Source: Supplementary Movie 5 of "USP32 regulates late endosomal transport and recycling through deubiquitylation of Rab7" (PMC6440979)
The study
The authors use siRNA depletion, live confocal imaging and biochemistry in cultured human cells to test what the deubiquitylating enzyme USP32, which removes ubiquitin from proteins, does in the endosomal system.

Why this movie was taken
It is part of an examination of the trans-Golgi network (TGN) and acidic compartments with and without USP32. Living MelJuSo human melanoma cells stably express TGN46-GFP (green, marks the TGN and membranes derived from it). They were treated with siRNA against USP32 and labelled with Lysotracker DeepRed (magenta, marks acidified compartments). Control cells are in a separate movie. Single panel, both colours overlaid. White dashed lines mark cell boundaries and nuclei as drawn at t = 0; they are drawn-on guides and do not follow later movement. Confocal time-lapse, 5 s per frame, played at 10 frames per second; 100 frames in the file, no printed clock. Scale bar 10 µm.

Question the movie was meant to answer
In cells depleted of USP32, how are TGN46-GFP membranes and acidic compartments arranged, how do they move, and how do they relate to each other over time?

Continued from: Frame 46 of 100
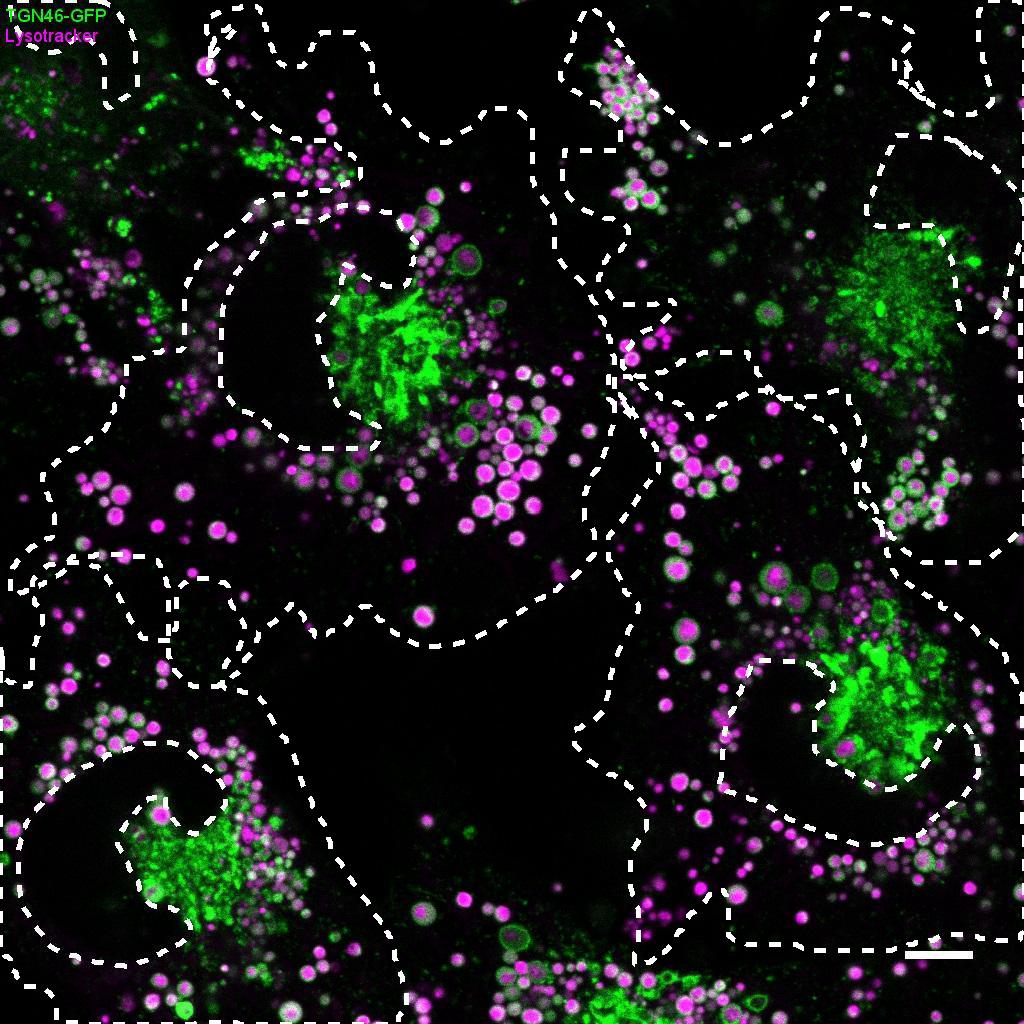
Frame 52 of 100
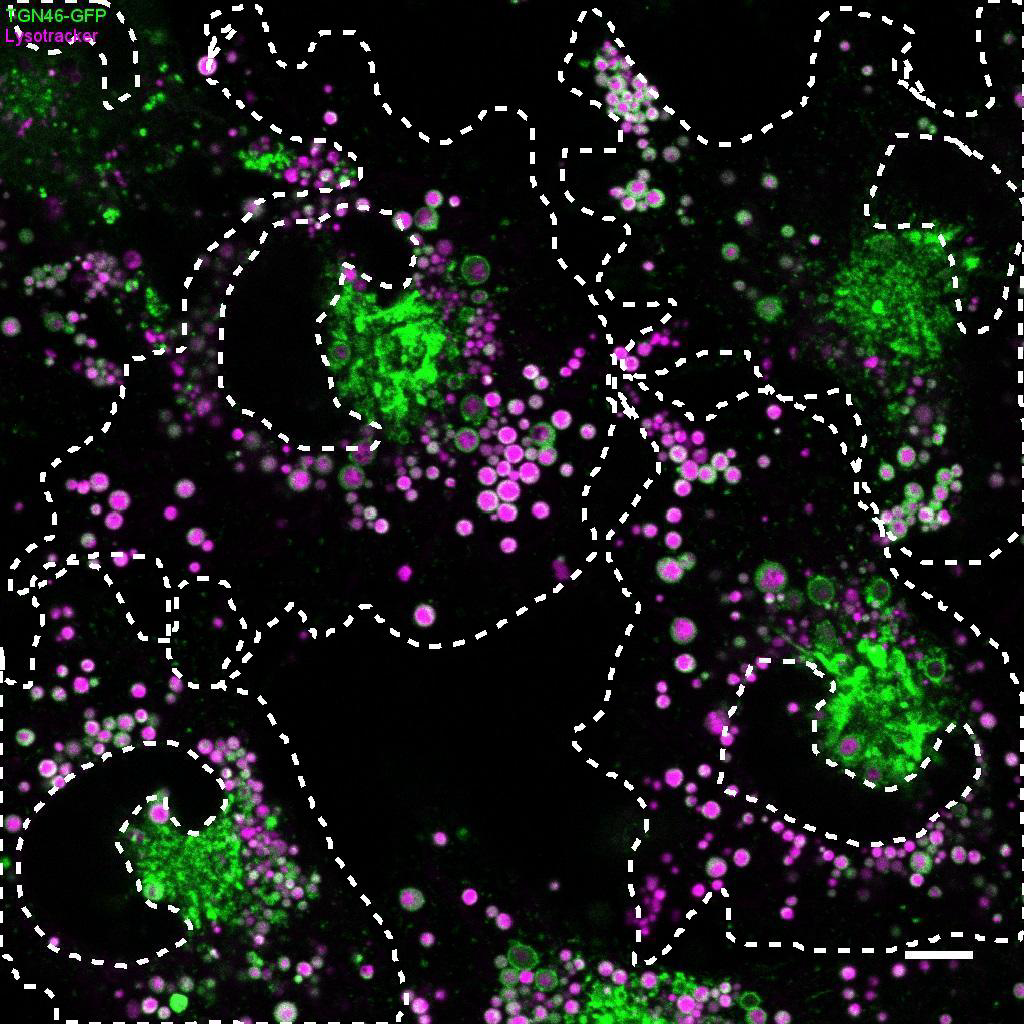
The TGN of the lower-right cell extends one or two fine TGN46 threads from its outer margin, visible only in the last 5–10 seconds. These are probably membrane tubules drawn out along microtubules, like the threads seen earlier in the lower-left cell, but none detaches or reaches an acidic vesicle. TGN membrane can thus still deform into tubule-like extensions without USP32; productive export is not shown.

Beside it, a Lysotracker-poor ring shifts about 3 µm outward with its rim intact. Another sharpens at the TGN's flank over 15–20 seconds, probably coming into focus rather than forming there. The embedded acidic vesicle dims again but stays put, further favouring focus over changing pH.

The bottom cell's large ring reverses again, drifting roughly 3 µm back toward the TGN. Below the lower-right nucleus, an acidic vesicle moves about 5 µm toward the nucleus, mostly in the first 15 seconds, then pauses, so smaller acidic compartments also move in bursts. I see no clear fusion.

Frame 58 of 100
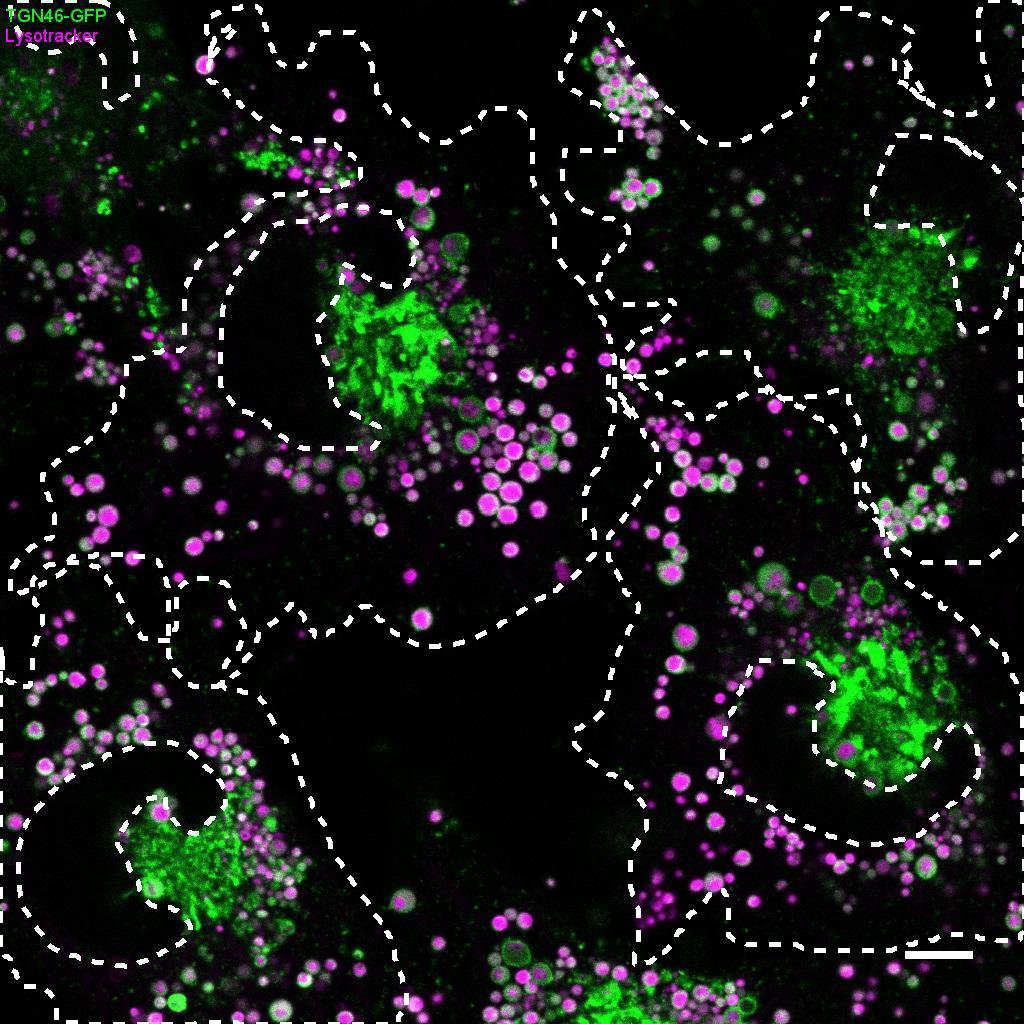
The fine threads on the lower-right cell's TGN prove short-lived. They fade early in the interval, leaving thicker, blunt TGN46 strands at that margin. The tubules probably retracted, though departure from the focal plane or unseen severing is possible, and no carrier can be followed away from the TGN.

Around this TGN the swollen compartments move locally rather than leave. One Lysotracker-poor ring slides about 3 µm along the flank, and another moves roughly 2 µm toward the TGN, then partly back. The large ring farther out gradually loses Lysotracker signal while TGN46 shows more across its face. That fits the focal plane now cutting nearer its cap, although loss of acidity is not excluded. The embedded acidic vesicle brightens yet again in place.

In the upper-left cell, a TGN46 ring travels about 4 µm around the TGN rather than toward or away from it, so transport is not purely radial. The bottom cell's large ring pauses, moving only about 1 µm. I see no clear fusion or fission.

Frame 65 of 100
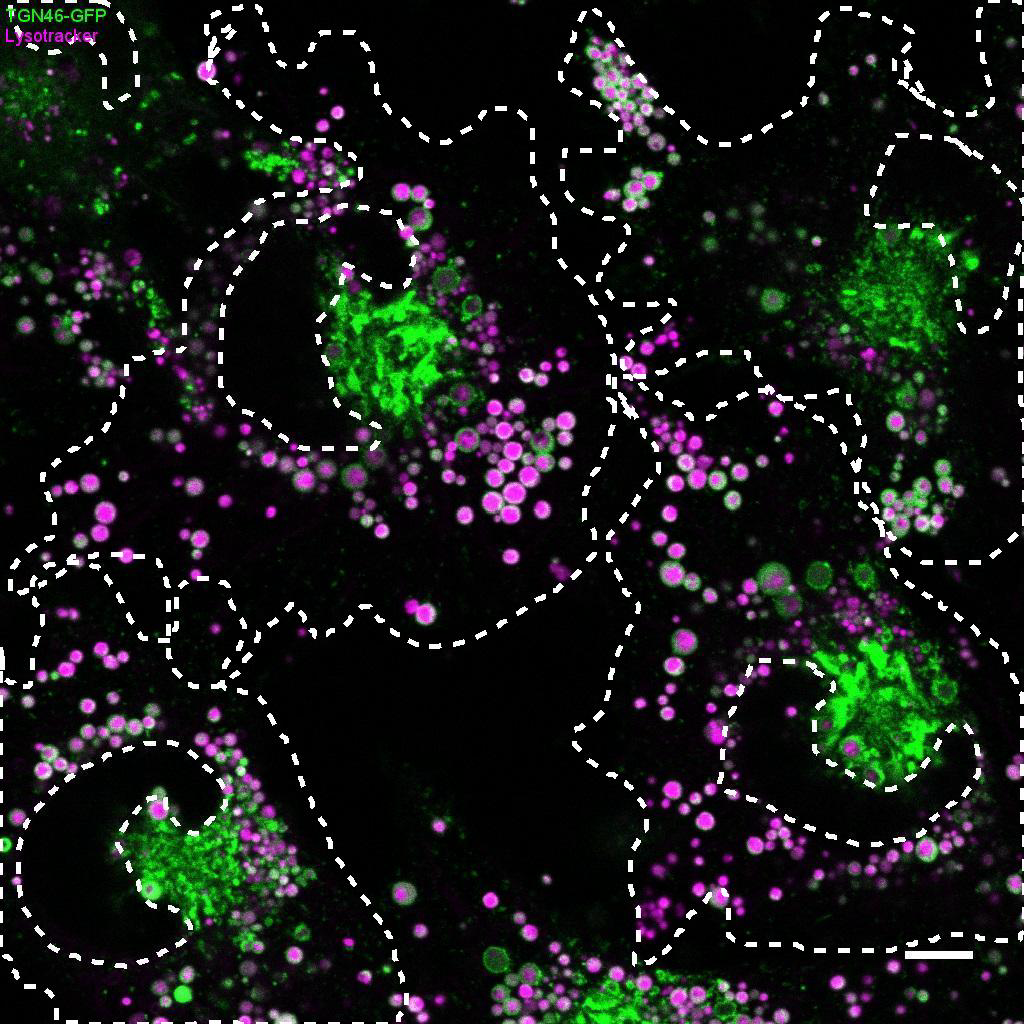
The enlarged compartments in these USP32-depleted cells keep making short excursions, and even direct contact between organelles does not lead to visible merging. In the upper-left cell, the small acidic body near the edge closes a gap of about 5 µm to the larger acidic vesicle, mostly in the last 20 seconds, and touches it again after their first contact at about 60 seconds and long separation. Their profiles stay separate, so this could be early docking or another passing encounter.

In the lower-right cell, two Lysotracker-poor rings side by side above the TGN move about 2 µm outward, mostly in the first 15–25 seconds, then stall. The large compartment next to them hardly moves, so the shift is local; motor pulling is likely, though the rings may be coupled by crowding. That large compartment still holds patchy Lysotracker, which argues against the complete loss of acidity considered earlier.

The bottom cell's large ring resumes outward movement, covering roughly 3 µm, while a TGN46 ring in the upper-left cell appears to move 4–5 µm toward its TGN. Transport thus remains possible in both directions. The TGN masses hold their shape and place, with no definite fusion or fission.

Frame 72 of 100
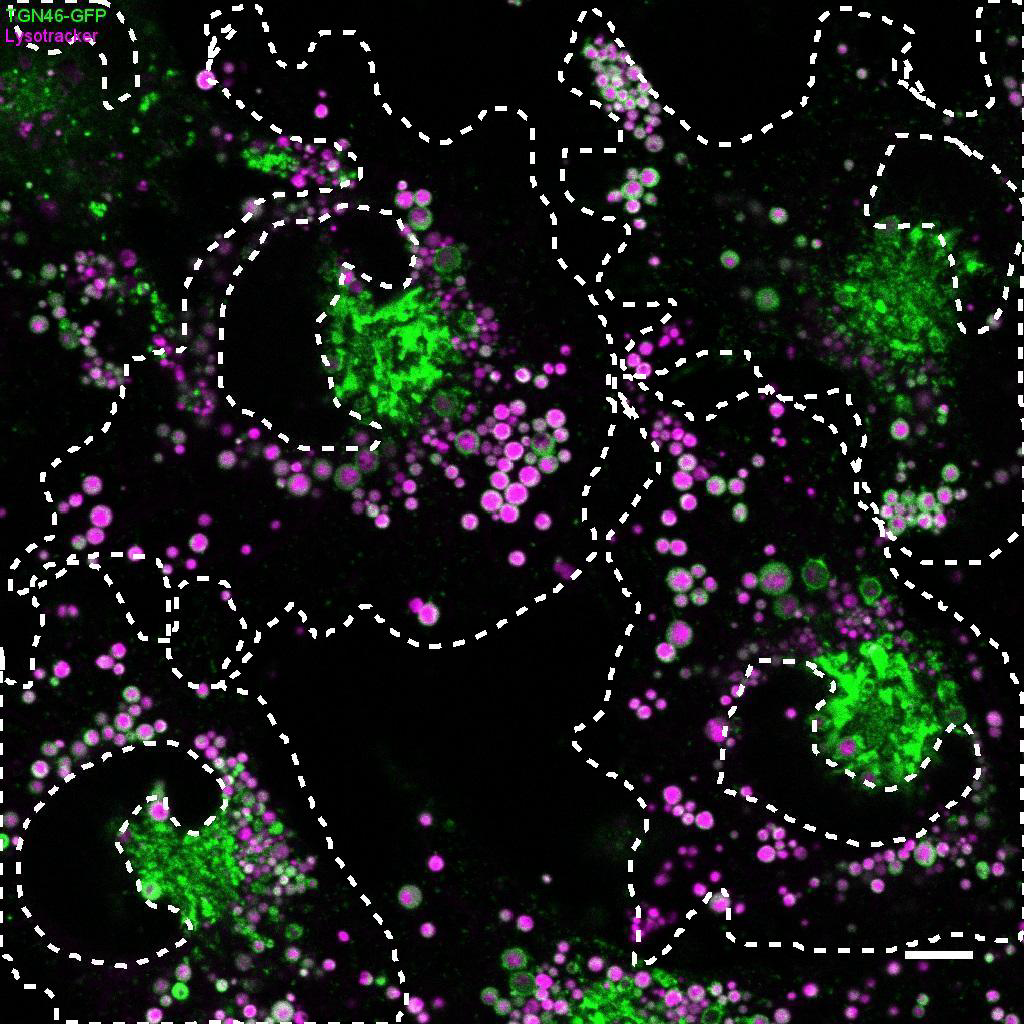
The acidic compartments of these USP32-depleted cells associate without visibly merging. The bottom cell's large ring reverses about 5 µm toward its TGN and, from about 325 seconds, meets a TGN46-rimmed neighbour with a stronger Lysotracker core. The two roll round each other while touching, and the ring stays distinguishable by its fainter lumen, so contact does not mix their contents visibly. A TGN46 spot at the ring's rim near 335 seconds lies about 1.5 µm farther off 5 seconds later; it may be a bud that left, or a passing carrier.

In the upper-left cell, the small acidic body that met a larger vesicle stays against it for the full 35 seconds. That is longer than their first contact, so a loose tether is possible. Small acidic vesicles left of the lower-right nucleus likewise gather into a tight group and remain separate.

Above the lower-right TGN, one Lysotracker-poor ring moves about 2 µm toward the TGN while its neighbour barely moves. Both rims carry small TGN46-rich spots, which could be membrane subdomains, attached carriers or tubule bases. The ring on the TGN's outer flank distorts and fades in the last 10 seconds, probably leaving focus, although collapse or merger with the TGN cannot be excluded.

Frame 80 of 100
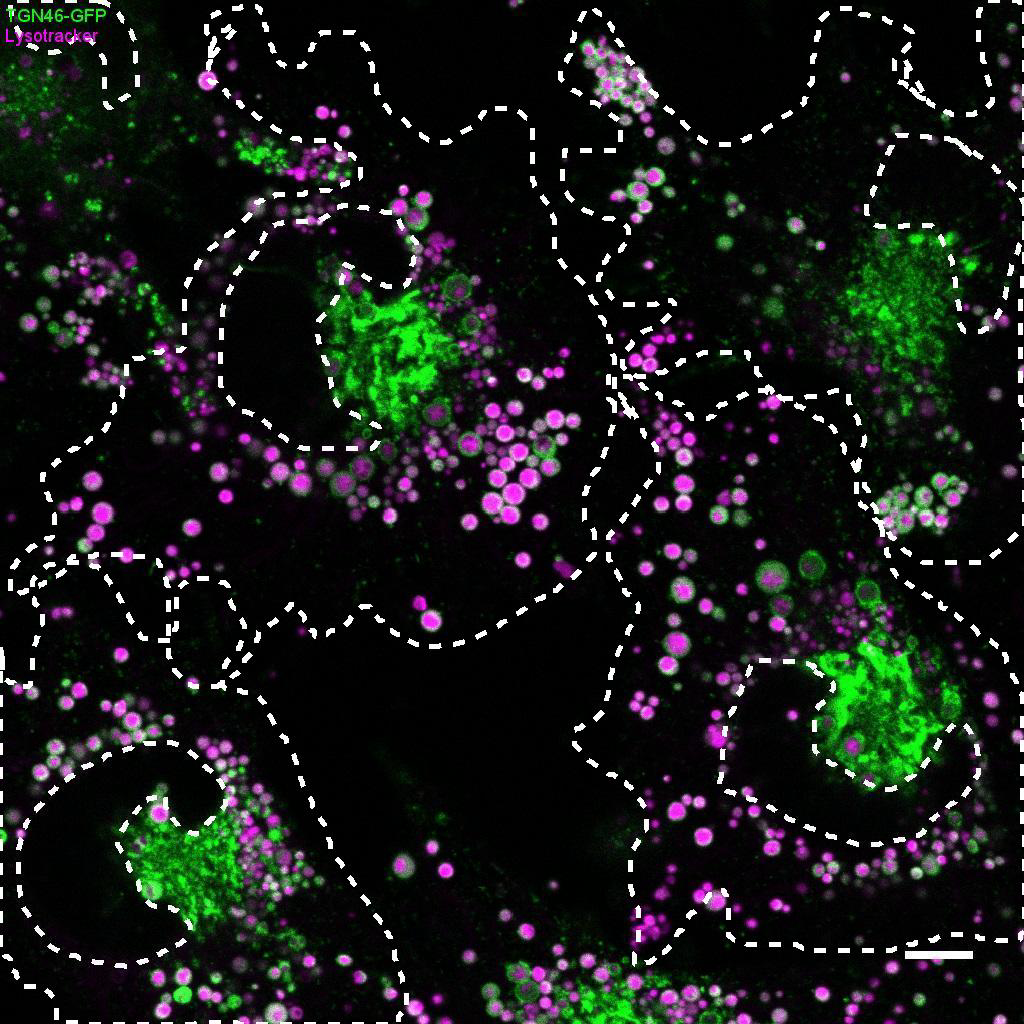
The swollen TGN46-positive compartments keep deforming and moving without visibly merging with the TGN or each other. The bottom cell's large ring now barely moves and stays pressed against its Lysotracker-rich neighbour for the whole 40 seconds, with two separate rims and unequal lumens. This is prolonged contact without content mixing, through tethering or crowding.

In the lower-right cell, a ring reappears on the TGN's outer flank within about 15 seconds, at roughly the place where one had distorted and faded. If it is the same organelle, loss from focus explains that disappearance better than the collapse or merger I left open. It ends narrower and brighter, perhaps squeezed, tilted or pressed against TGN membrane. Above this TGN, the two angular Lysotracker-poor rings round up again. One briefly looks filled with TGN46 before hollowing, as expected if its cap crossed the focal plane.

A TGN46-rimmed acidic vesicle outside the bottom cell's TGN moves about 4–5 µm farther out, so individual transport continues. In the upper-left cell, the contacting pair opens a clear gap of roughly 2 µm by about 385 seconds and largely closes it again within 10 seconds. Its contact is therefore reversible and any tether loose. I see no definite fusion or fission.

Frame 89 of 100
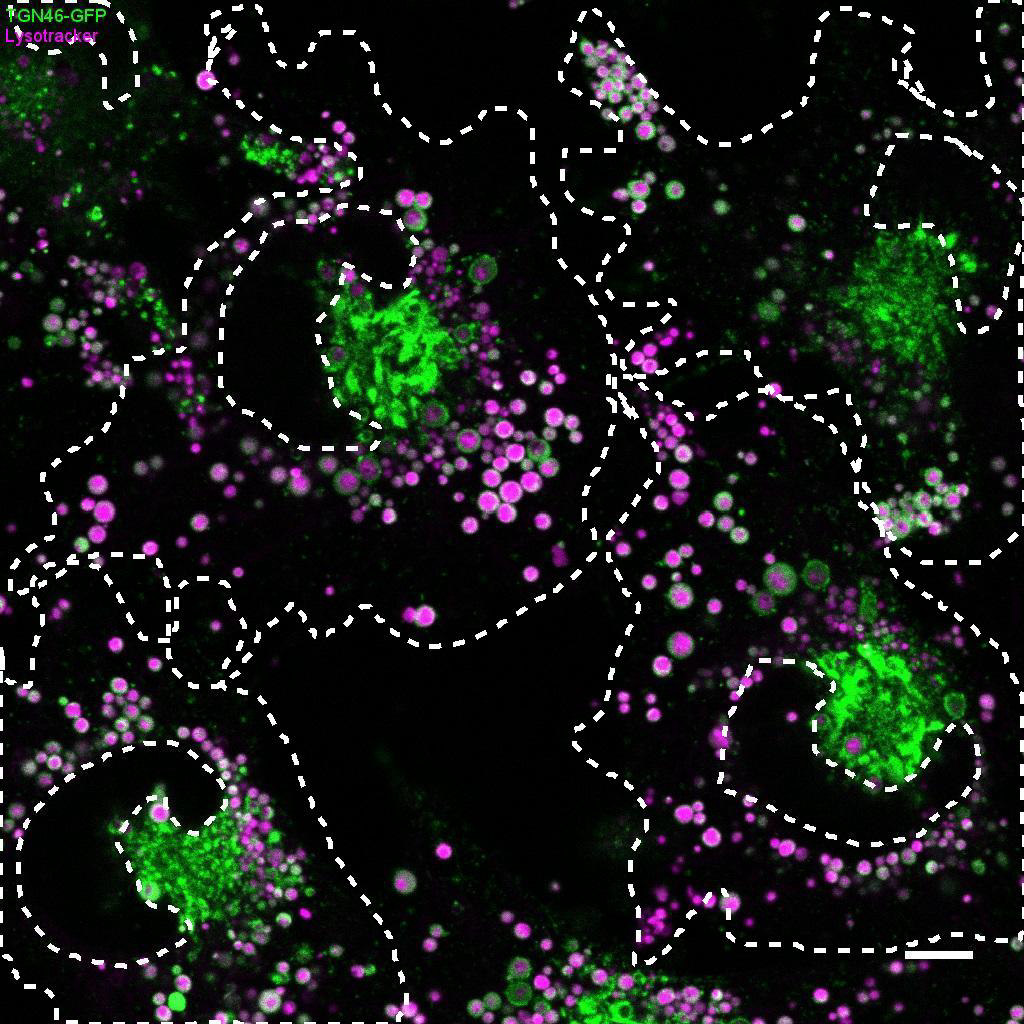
The swollen TGN46-positive compartments in these USP32-depleted cells can run along the TGN surface without being absorbed by it. In the lower-right cell, the flank ring I described as narrowed reopens within about 5 seconds. It slides roughly 3 µm along the TGN, then reverses about 4 µm, ending slightly clear of it with an intact rim. Its narrow shape was therefore transient, and its contact with the TGN looks like passing apposition rather than merger.

Above this TGN, another Lysotracker-poor ring moves about 2 µm inward and gathers a bright TGN46 tuft, some 2 µm long, on its side away from the TGN over the last 15–20 seconds. The ring stays hollow, with a faint Lysotracker core, until the last 5 seconds, when ring and tuft together look like one elongated strand. The tuft could be tubules or buds forming on the endosome, or TGN46 carriers clustering against it; no join to the TGN is visible.

In the upper-left cell, a ring with a weakly acidic lumen appears to move about 5 µm away from the TGN, probably pulled by kinesin. The acidic pair near the edge comes back into contact and pivots side by side. The vesicle embedded in the lower-right TGN stays put. I see no definite fusion or fission.

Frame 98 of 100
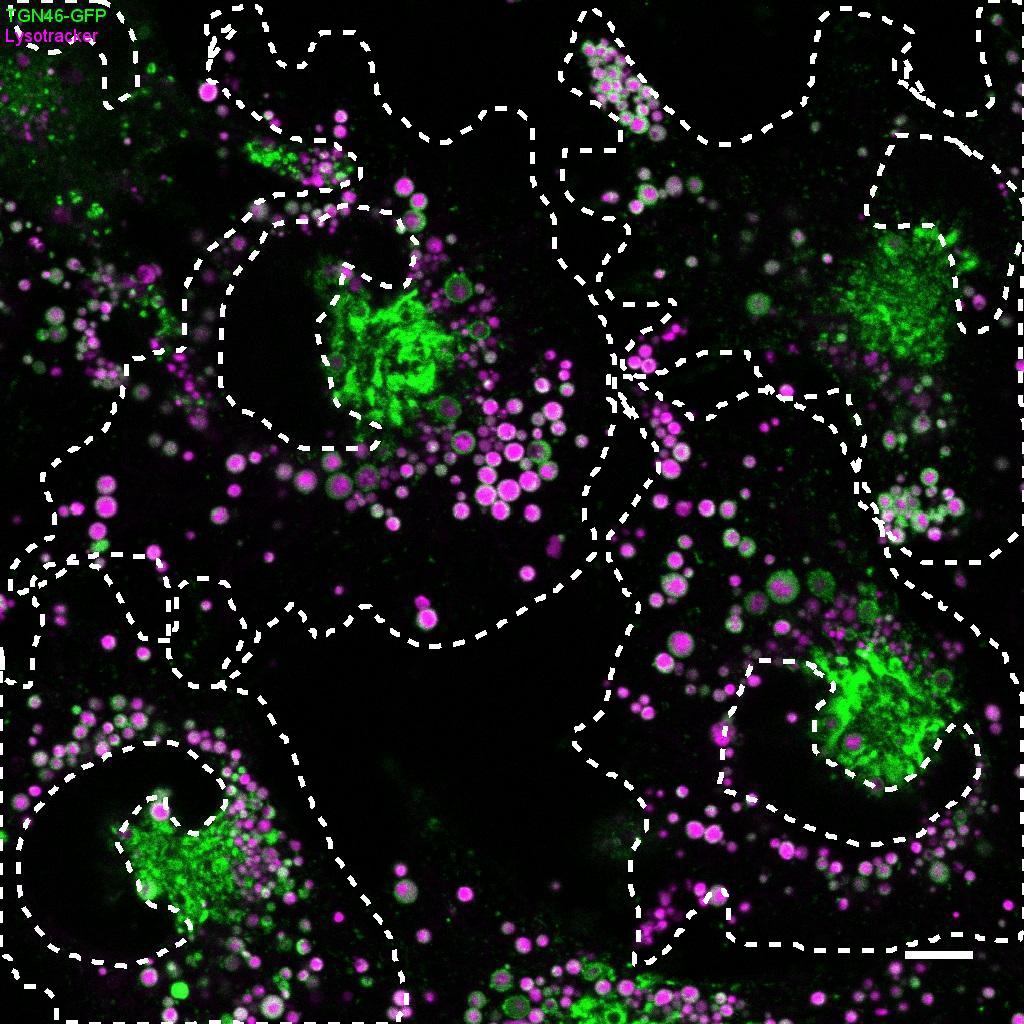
The membrane that looked like a thin TGN46 strand above the lower-right TGN is a hollow ring again within 5 seconds, with its TGN46 tuft still beside it, then fills and shrinks somewhat as its cap probably crosses the focal plane. The strand was therefore momentary; the ring neither merged with the TGN nor converted into a tubule. The flank ring again slides along the TGN, roughly 4 µm and mostly in the second half of these 45 seconds, keeping its rim as it closes against TGN membrane. The embedded acidic vesicle stays put.

In the upper-left cell, what is probably the ring that had moved outward returns about 4–5 µm toward the TGN, as expected if dynein takes over from kinesin. The acidic pair near the edge parts by about 1–2 µm early in the interval and touches again by its end. Repeated touching and parting without merging looks more like brief, reversible contact than a firm tether.

Across roughly eight minutes of USP32 depletion, acidic, TGN46-rimmed compartments remain mobile and persist beside a coherent TGN, with no definite fusion. Their abundance, far above that in the companion control cells, fits impaired retrieval, though retrieval itself is not measured here.

